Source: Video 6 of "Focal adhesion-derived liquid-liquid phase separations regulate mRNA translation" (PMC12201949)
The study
The authors express tagged p130Cas, a protein of integrin-mediated focal adhesions, in cultured cells, film where it goes, and test whether its behaviour is related to cell adhesion and protein synthesis.

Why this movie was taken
It belongs to the optogenetic experiments. Human breast cancer MCF7 cells stably express modest levels of cry2-tagRFP-p130Cas: p130Cas fused to a red fluorescent protein and to Cry2, a light-responsive module used to increase the valency of protein interactions under blue light. Cells were kept in the dark, then a single cell was irradiated with a 488 nm laser for 0.5 s. One panel, spinning disk confocal, tagRFP channel (568 nm excitation). The display appears to be intensity-coded (black/blue low, yellow/white high; inferred from other figures). The 0 s frame, labelled "Before", precedes irradiation; frames from 15 s on follow it (the last is labelled "After"). Frames are 15 s apart, to 2700 s (45 min). Scale bar 50 µm.

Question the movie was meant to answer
Does the distribution of cry2-tagRFP-p130Cas in the cell change after a brief blue-light pulse, and if so, how and over what time?

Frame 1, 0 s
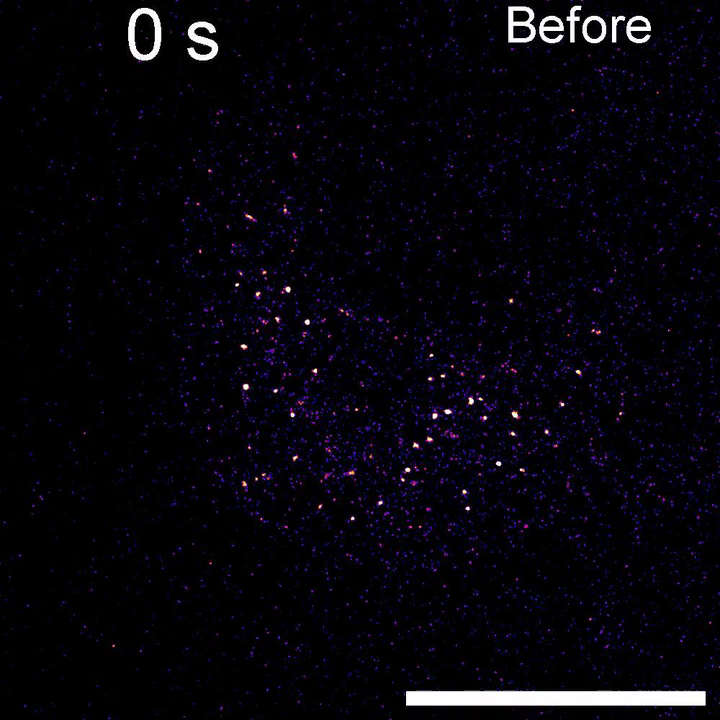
P130Cas is a scaffold at integrin adhesions. In other cells, its SH3 domain binds FAK, and its substrate domain carries many tyrosine motifs that Src-family kinases phosphorylate, creating docking sites for SH2 proteins such as Crk and Nck. Because one molecule offers many binding sites, p130Cas can build networks: purified phosphorylated p130Cas condenses with Nck and N-WASP into droplets (PMC8791637). Cry2 lets the experimenters push this: blue light makes it oligomerise within seconds, and its multimers decay in the dark with a half-life near 5.5 min (PMC8203837). The 0.5 s pulse therefore asks whether a brief rise in valency is enough to make p130Cas cluster, and whether any clusters outlast the trigger. Imaging tagRFP at 568 nm should barely excite Cry2, so it can report location without driving the switch.

In the dark, this MCF7 cell already holds some of its p130Cas in a few dozen compact puncta, about 1 µm or smaller, scattered across the cell with sparse, faint signal between them. Most are round; a few toward one end are slightly elongated, possibly small adhesions. The round ones could be pre-existing p130Cas assemblies, vesicles or aggregates of the fusion protein; without an adhesion marker this frame cannot separate them. The faint signal probably includes dispersed cytosolic p130Cas, since it is denser within the cell than outside, but the cell edge is indistinct. These puncta are the baseline, so only new or growing ones would count as a light response.

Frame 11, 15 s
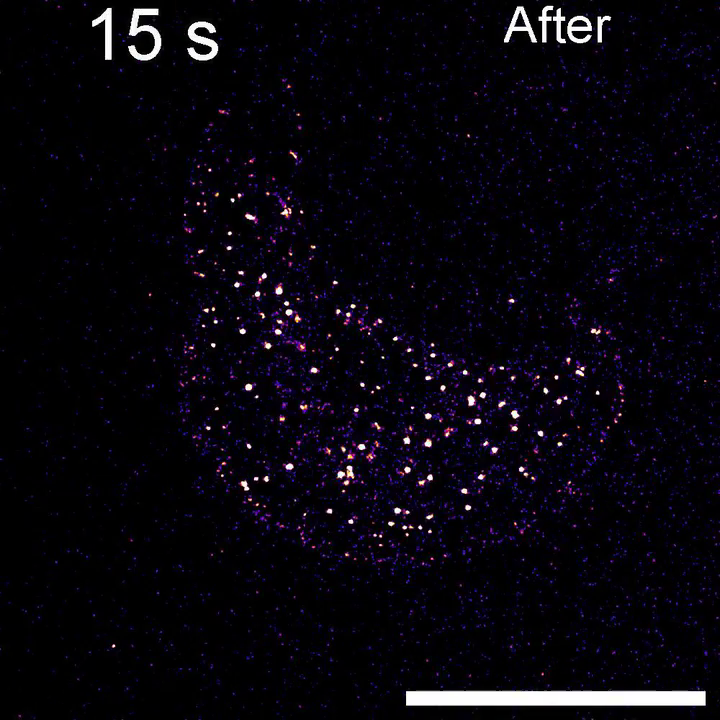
P130Cas condenses into many new clusters within 15 s of the pulse. Countable puncta rise about 2.5-fold throughout the cell, and many are larger and brighter than those seen in the dark. Several older puncta remain near their original positions and have brightened, so pre-existing assemblies probably recruit p130Cas while new ones nucleate. This is far too fast for protein synthesis. Light-activated Cry2 probably links p130Cas molecules already in the cytosol, which can diffuse the few micrometres between clusters in about a second. The faint signal between clusters has not yet fallen; many of the new assemblies may still be too small to stand out from it. The cell's total visible signal rises by about 60%, probably because p130Cas too dilute to show becomes visible once concentrated, perhaps with some help from a slight focus change.

Small puncta now also trace much of the convex cell margin, from about a dozen to nearly 40, and some elongated, adhesion-like structures are brighter, suggesting p130Cas accumulates there too. A focus change hardly explains so many new puncta cell-wide. Cry2 self-association alone might suffice, although mCherry-Cry2 without a partner stays largely diffuse in other cells (PMC13604679); a Cry2-tagRFP control is needed here.

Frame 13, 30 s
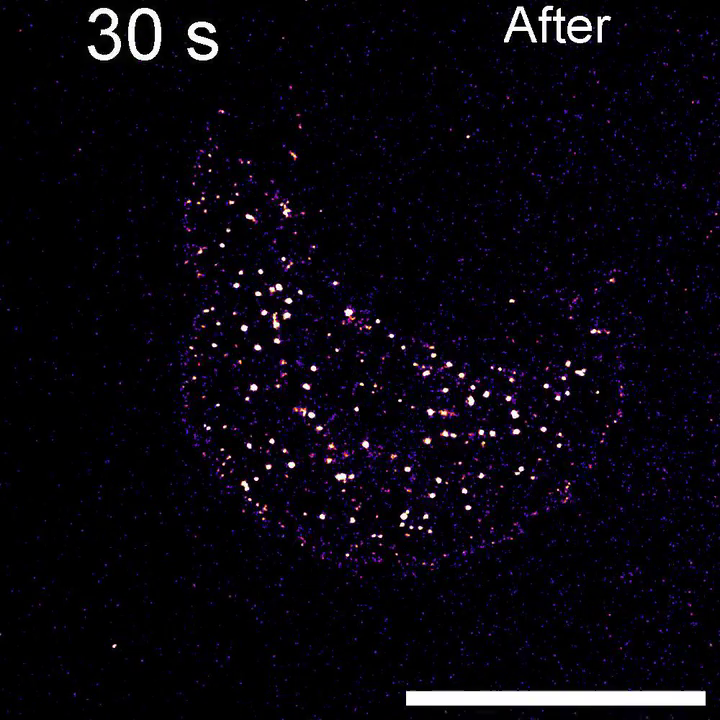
The burst of clustering is nearly complete: p130Cas clusters are only about 15% more numerous than at 15 s and cover about a fifth more area, so most of the assembly visible so far fell within the first interval. The convex margin gains further puncta too. Cry2 in other cells reverts over minutes, so most of it is probably still active. The slowing could mean that most of the readily recruitable p130Cas is already captured, or that loss is coming to balance new assembly.

The clusters have two mobilities. Many in the cell interior have shifted by a micrometre or more, and a few are smeared, probably because they moved during the exposure; these are likely free in the cytoplasm or carried on moving structures. Several elongated ones near the margin stay put, consistent with anchorage at adhesions.

Near the concave edge, three small puncta have given way to one larger, brighter punctum, and a neighbouring pair in the interior now touches. This may be coalescence, but 15 s gaps cannot exclude rearrangement or movement in depth.

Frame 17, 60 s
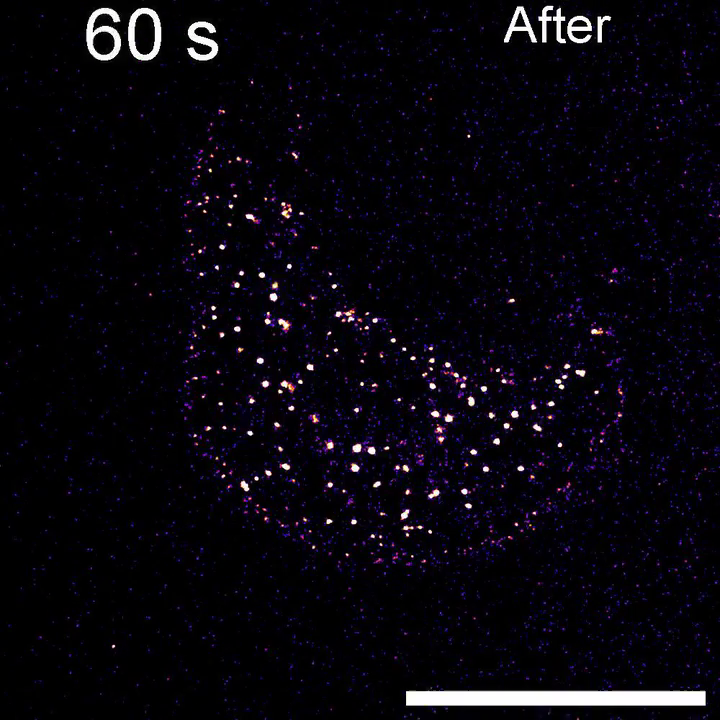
P130Cas clusters persist with little further assembly through the first minute. Their number is similar to that at 30 s or perhaps slightly lower, a difference that movement through the confocal plane could explain. The faint signal between clusters has meanwhile dropped by about a tenth to a sixth below its level in the dark, as expected if the clusters have drawn p130Cas out of the cytosol. Cry2 has had time for only part of its dark reversion in other cells, so this does not yet show that clusters outlast active Cry2.

The contrast in mobility holds. Interior clusters rearrange over several micrometres between frames, too far to match individually, and some still look ragged or smeared, as expected if they move during exposure. Diffusion, cytoplasmic flow or motor transport could each do this. Elongated clusters at the lower margin, a small row just inside it and a chain along the concave edge keep their positions, so these are probably tethered to adhesions or the cortex.

The larger punctum near the concave edge is a group of small puncta again, so the earlier apparent coalescence there was not lasting; a mobile cluster may simply have overlapped them.

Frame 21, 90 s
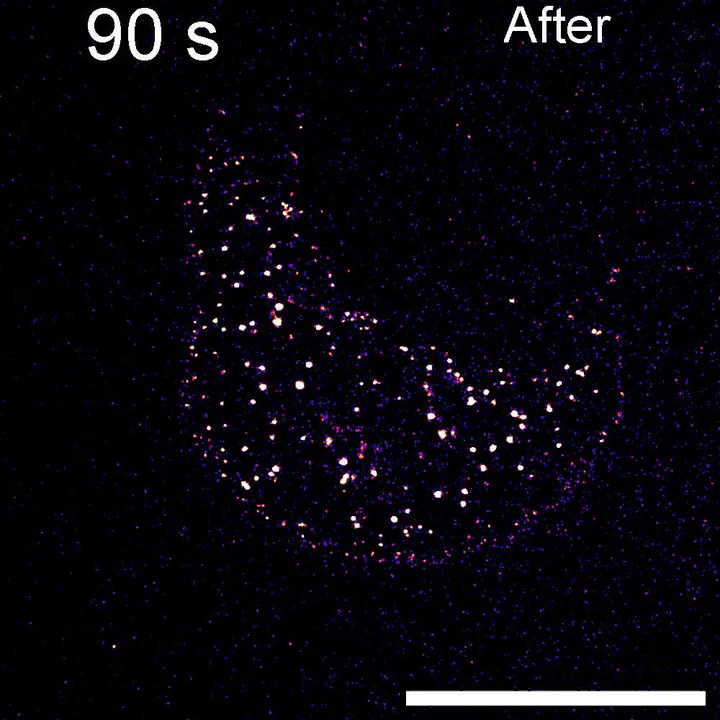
P130Cas clusters still persist at 90 s, and a few interior ones hint at coarsening, while overall abundance is similar or slightly lower. In the left-central cytoplasm, a punctum with a ragged neighbour at 60 s is followed at 75 s by one larger irregular cluster, then at 90 s by a compact, round one. Liquid-like clusters could fuse and round up this way, but interior clusters move micrometres between frames, so identity is uncertain. Overlap, or a different cluster entering the plane, would look the same. Slightly fewer clusters would fit coarsening, early disassembly or movement out of plane.

The earlier suggestion that the whole concave-edge chain was tethered needs correcting: its middle stretch fades by 75 s and is largely gone by 90 s, so those clusters were mobile or short-lived. The bright cluster at the lower-left margin and the small group at the upper end of the concave edge stay in place, consistent with local anchorage.

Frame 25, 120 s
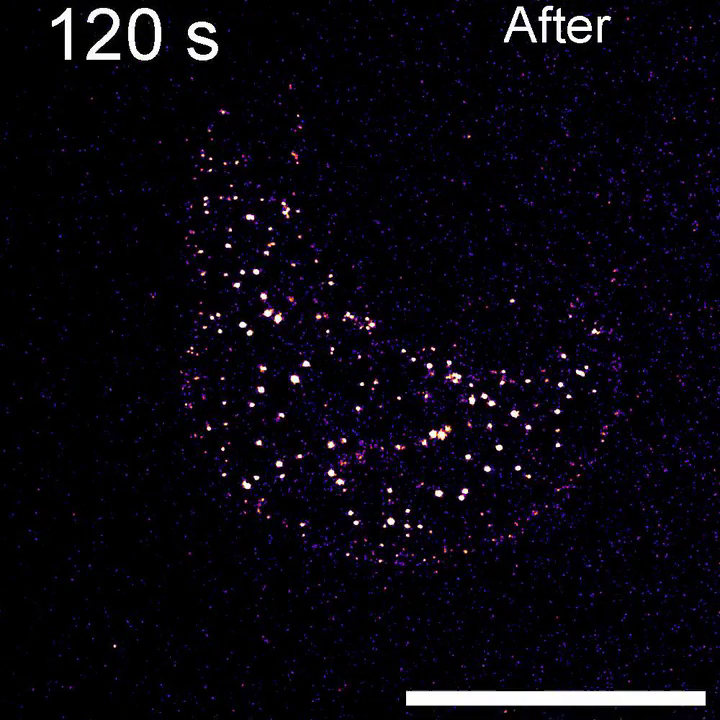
P130Cas clusters persist two minutes after the pulse, with no new wave of assembly, and many interior ones now stay within about a micrometre from frame to frame. The round cluster in the left-central cytoplasm remains compact beside its smaller neighbour, and a trio in the lower interior barely moves, so my earlier claim that interior clusters travel too far to match individually was too broad. Crowding by cytoskeleton or organelles, or attachment to them, probably confines these clusters.

Others still move. Near the cell centre, a cluster lying about 3 µm from a large ragged one at 90 s has probably moved beside it by 120 s, forming a touching group with distinct lobes. This is contact without resolved fusion, so it does not yet support liquid-like coalescence.

Small puncta along the convex margin are about as numerous as at 90 s and at most slightly dimmer. Disassembly there as Cry2 reverts is therefore not yet evident; a slight focus change would be enough to explain the difference.

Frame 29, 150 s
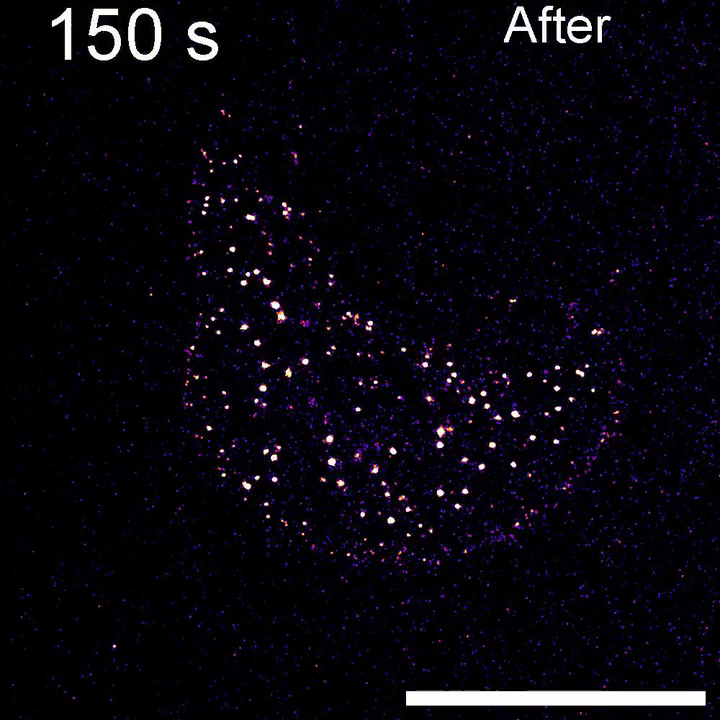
P130Cas clusters keep rearranging, with no clear net assembly or loss at 150 s: their overall abundance resembles that at 120 s. If Cry2 reverts here as in other cells, some active Cry2 probably remains, so this persistence still cannot be credited to p130Cas's own multivalency.

Cluster contacts look mostly reversible or incomplete. The multilobed group near the cell centre stays ragged at 135 s, then becomes one bright cluster with a dim neighbour and a separate round cluster about 2 µm away. Partial fusion, separation of a lobe or movement in depth could each explain this. In the upper-left cytoplasm, two large clusters shift and reorient together but remain distinct, perhaps because they share an attachment or resist merging.

The round left-central cluster turns smaller and ragged, which weakens my earlier hint of coarsening by fusion and rounding. The lower-left margin cluster and the concave-edge group hold their places, still consistent with local anchorage.

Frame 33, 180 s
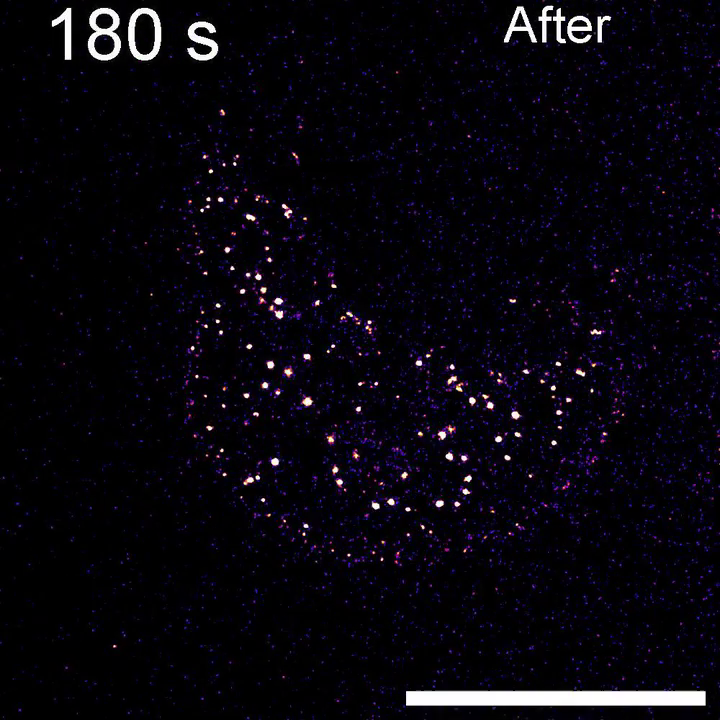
P130Cas clusters seem to be shifting toward fewer, slightly larger ones. Abundance looks modestly lower than at 150 s, and the cell gives its best candidate for fusion so far. Just inside the lower-left margin, a tight trio of small clusters is replaced by one larger, irregular cluster at 165 s and a rounder one in nearly the same place at 180 s. Little drift makes identity more secure than in earlier cases, and rounding would suit a liquid-like assembly. Overlap or a change in depth remains possible, and one event does not establish material state.

Other clusters resist merging. The upper-left pair moves about a micrometre apart by 165 s and closes up again without joining, which weakens my suggestion of a rigid shared attachment. The central cluster still sits beside its dimmer neighbour.

Part of the decline could instead be disassembly as Cry2 reverts, or loss from the plane: the lower-right margin has dimmed too. The concave-edge group stays in place.

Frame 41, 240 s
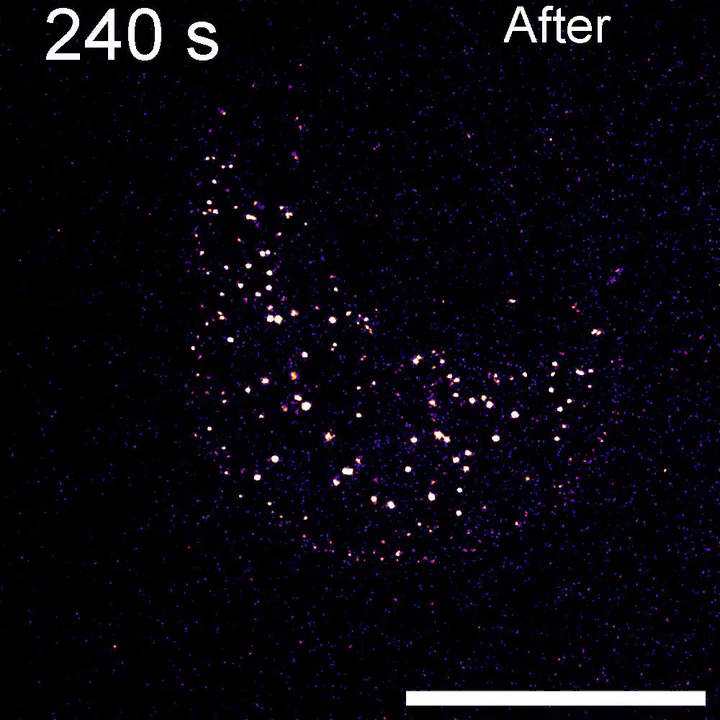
P130Cas clusters persist to 4 min while continuing to collide, and the contacts end differently. Just inside the lower-left margin, the round cluster proposed as a fusion product stays single and compact through 240 s, which modestly strengthens that reading. Beside it, an elongated cluster resolves into two at 195 s, then a single larger one occupies the site from 210 s, a second candidate for fusion, though loss of one partner from the plane is possible.

Other contacts do not last. In the left-central cytoplasm, a large cluster and its neighbour approach, form one elongated body at 225 s, and are distinct again at 240 s. The upper-left pair likewise blends at 195 s but shows two lobes later. Such reversibility suggests transient adhesion or overlap below the resolution limit, so coalescence is not the general rule.

Puncta along the side margins look sparser, while part of the concave-edge group remains. Some active Cry2 probably remains, so persistence is not yet independent of it.

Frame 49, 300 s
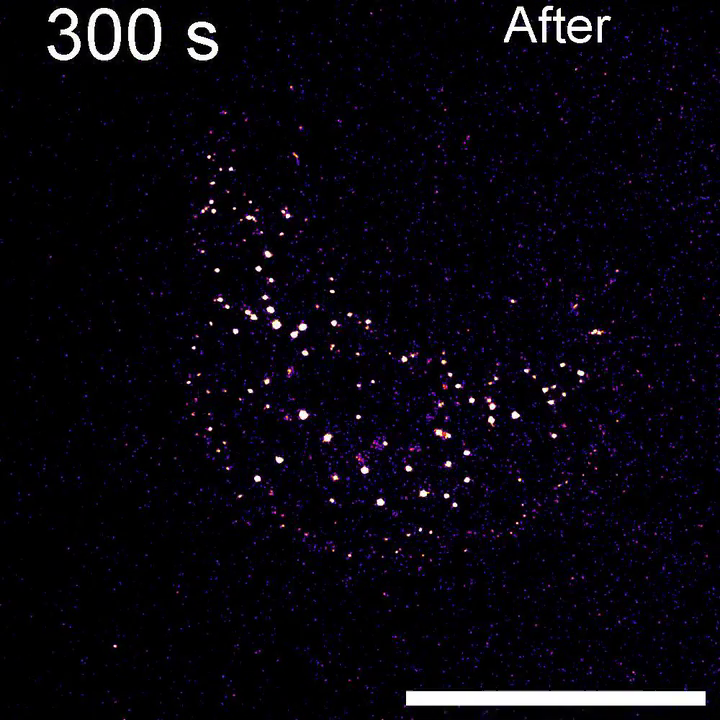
P130Cas clusters continue to coarsen locally at 5 min, and the cell now gives its clearest fusion candidate. In the lower interior, two compact clusters about 3 µm apart at 240 s touch at 255 s, and a single, larger round cluster replaces them at 270 s and remains through 300 s. Its area, about 1.5 µm² against roughly 1 µm² for each partner, is what merging two spheres would give. Approach, contact and lasting rounding are what liquid-like coalescence would produce, and the gain in size makes loss of one partner from the focal plane less likely.

The left-central contact I called reversible needs revising: from 255 s only one round cluster is seen there, through either delayed fusion or loss of its neighbour. The upper-left pair instead separates by about 3 µm by 270 s, so contact alone does not ensure merging.

Large interior clusters persist, and the row of small puncta along the convex margin can still be followed, though it has lost over a third of its early members. In other cells Cry2 multimers decay with a half-life of about 5.5 min (PMC8203837), so nearly half may now be inactive, but enough probably remains to help hold clusters together.

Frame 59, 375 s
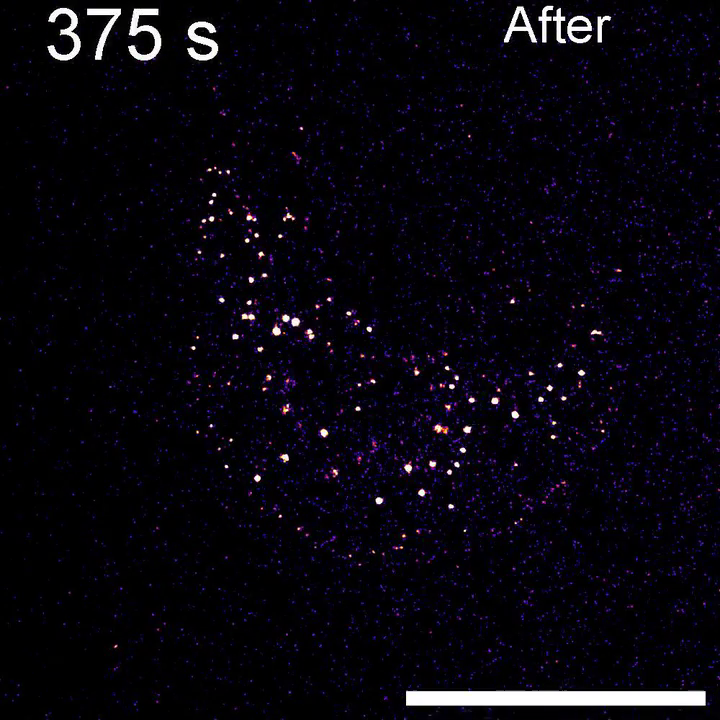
P130Cas clusters thin gradually past 6 min, with no general collapse: their number falls by about an eighth in this interval and is now a little over half its early peak. If Cry2 reverts with a half-life near 5.5 min, somewhat under half is still active, so most of this loss could simply follow Cry2. Small puncta on the convex margin go faster, with fewer than half of their early number left. The faint signal between clusters is returning toward its level in the dark, as release of p130Cas would produce.

Some of the decline looks abrupt. The large round left-central cluster stays compact through 360 s but is absent at 375 s, when only a ragged body remains about 3 µm away, probably a smaller neighbour already there at 360 s. A lower-interior cluster is compact until 345 s, ragged at 360 s and almost gone at 375 s. Gradual Cry2 reversion should probably shrink clusters together, so movement out of plane fits better, though local break-up is possible.

Another lower-interior pair adds a modest fusion candidate: two small clusters at 330 s form an elongated body at 345 s, and one larger, compact cluster by 360 s. The large upper-left clusters repeatedly crowd together but stay distinct. Several clusters near the right and lower-left margins barely move, consistent with anchorage.

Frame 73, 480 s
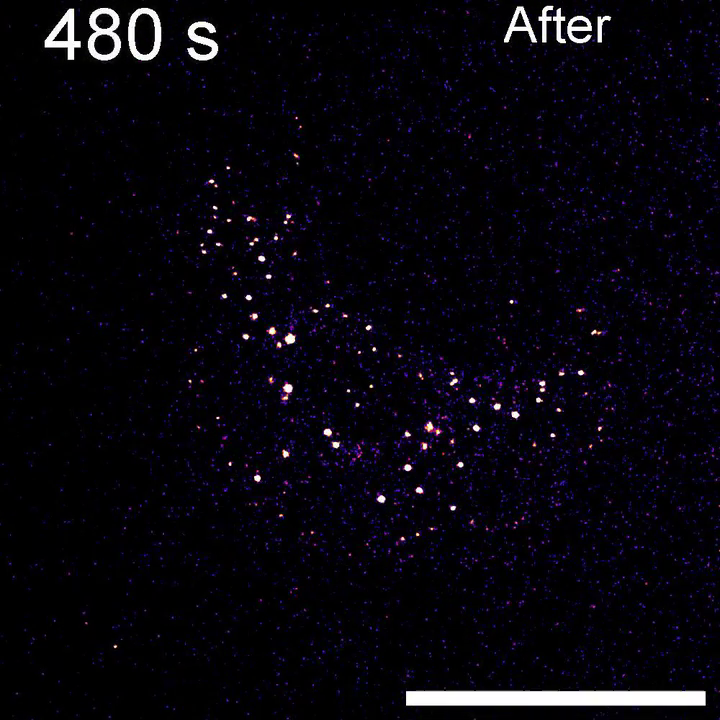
P130Cas remains condensed at 8 min, with its clusters becoming fewer while some grow by merging. In the upper-left cytoplasm, two touching clusters at 375 s are replaced by one by 390 s. It stays round and grows again around 435–450 s, when a small neighbour touching it disappears, and is now among the largest in the cell, so my view that this group stays distinct needs correcting. Lasting merger with growth suits liquid-like coalescence, though a partner may have left the plane.

The left-central cytoplasm gives another candidate. Dim, ragged bodies and a few small clusters lie there until 435 s; at 450 s two compact clusters sit about 2–3 µm apart, and by 465 s one cluster with about their summed volume replaces them and persists. Local fusion therefore explains the large cluster at least as well as return from another depth.

Two clusters below it sit about 2–3 µm apart from 435 s without merging, and the central group turns compact, then ragged again. Marginal puncta are sparser, at about a third of their early number. If Cry2 reverts with a half-life near 5.5 min, about a third would still be active, and about two fifths of the clusters remain, so their persistence does not yet require other stabilising interactions.

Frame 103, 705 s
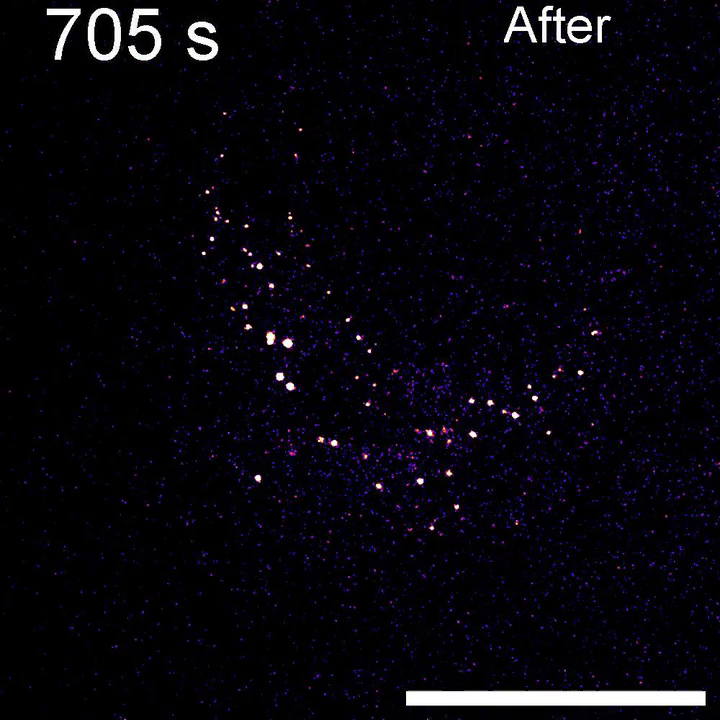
P130Cas clusters thin out by nearly 12 min, but the largest stay condensed. The row of small puncta along the convex margin is now almost entirely gone, whereas interior puncta have fallen only to about half of their early number, and the large upper-left cluster stays round and bright. Cry2 clusters in other cells behave in a similar way: small ones dissociate within 10 min, while large ones can last an hour in the dark (PMC5601944). Weakly held clusters may therefore be dissolving while larger ones are held by p130Cas's own interactions, residual Cry2 or multiple weak Cry2 contacts. A rise of the focal plane away from the substrate could also hide marginal puncta.

The faint signal in the central cytoplasm has recovered to its level in the dark or slightly above, and it now outlines the nucleus as a dark oval beside the concave edge. That recovery suits p130Cas returning from clusters to the cytosol and argues against bleaching as the main cause of their loss, though a change in focal height could also brighten this region. Several lower-interior clusters still bright at 660 s are gone by 705 s, a drop abrupt enough to involve depth.

Proximity still does not guarantee fusion. Two compact left-central clusters remain distinct about 2–3 µm apart, whereas two beside the large upper-left cluster draw into one two-lobed body by 705 s. The lower-left margin cluster holds its place, supporting anchorage.

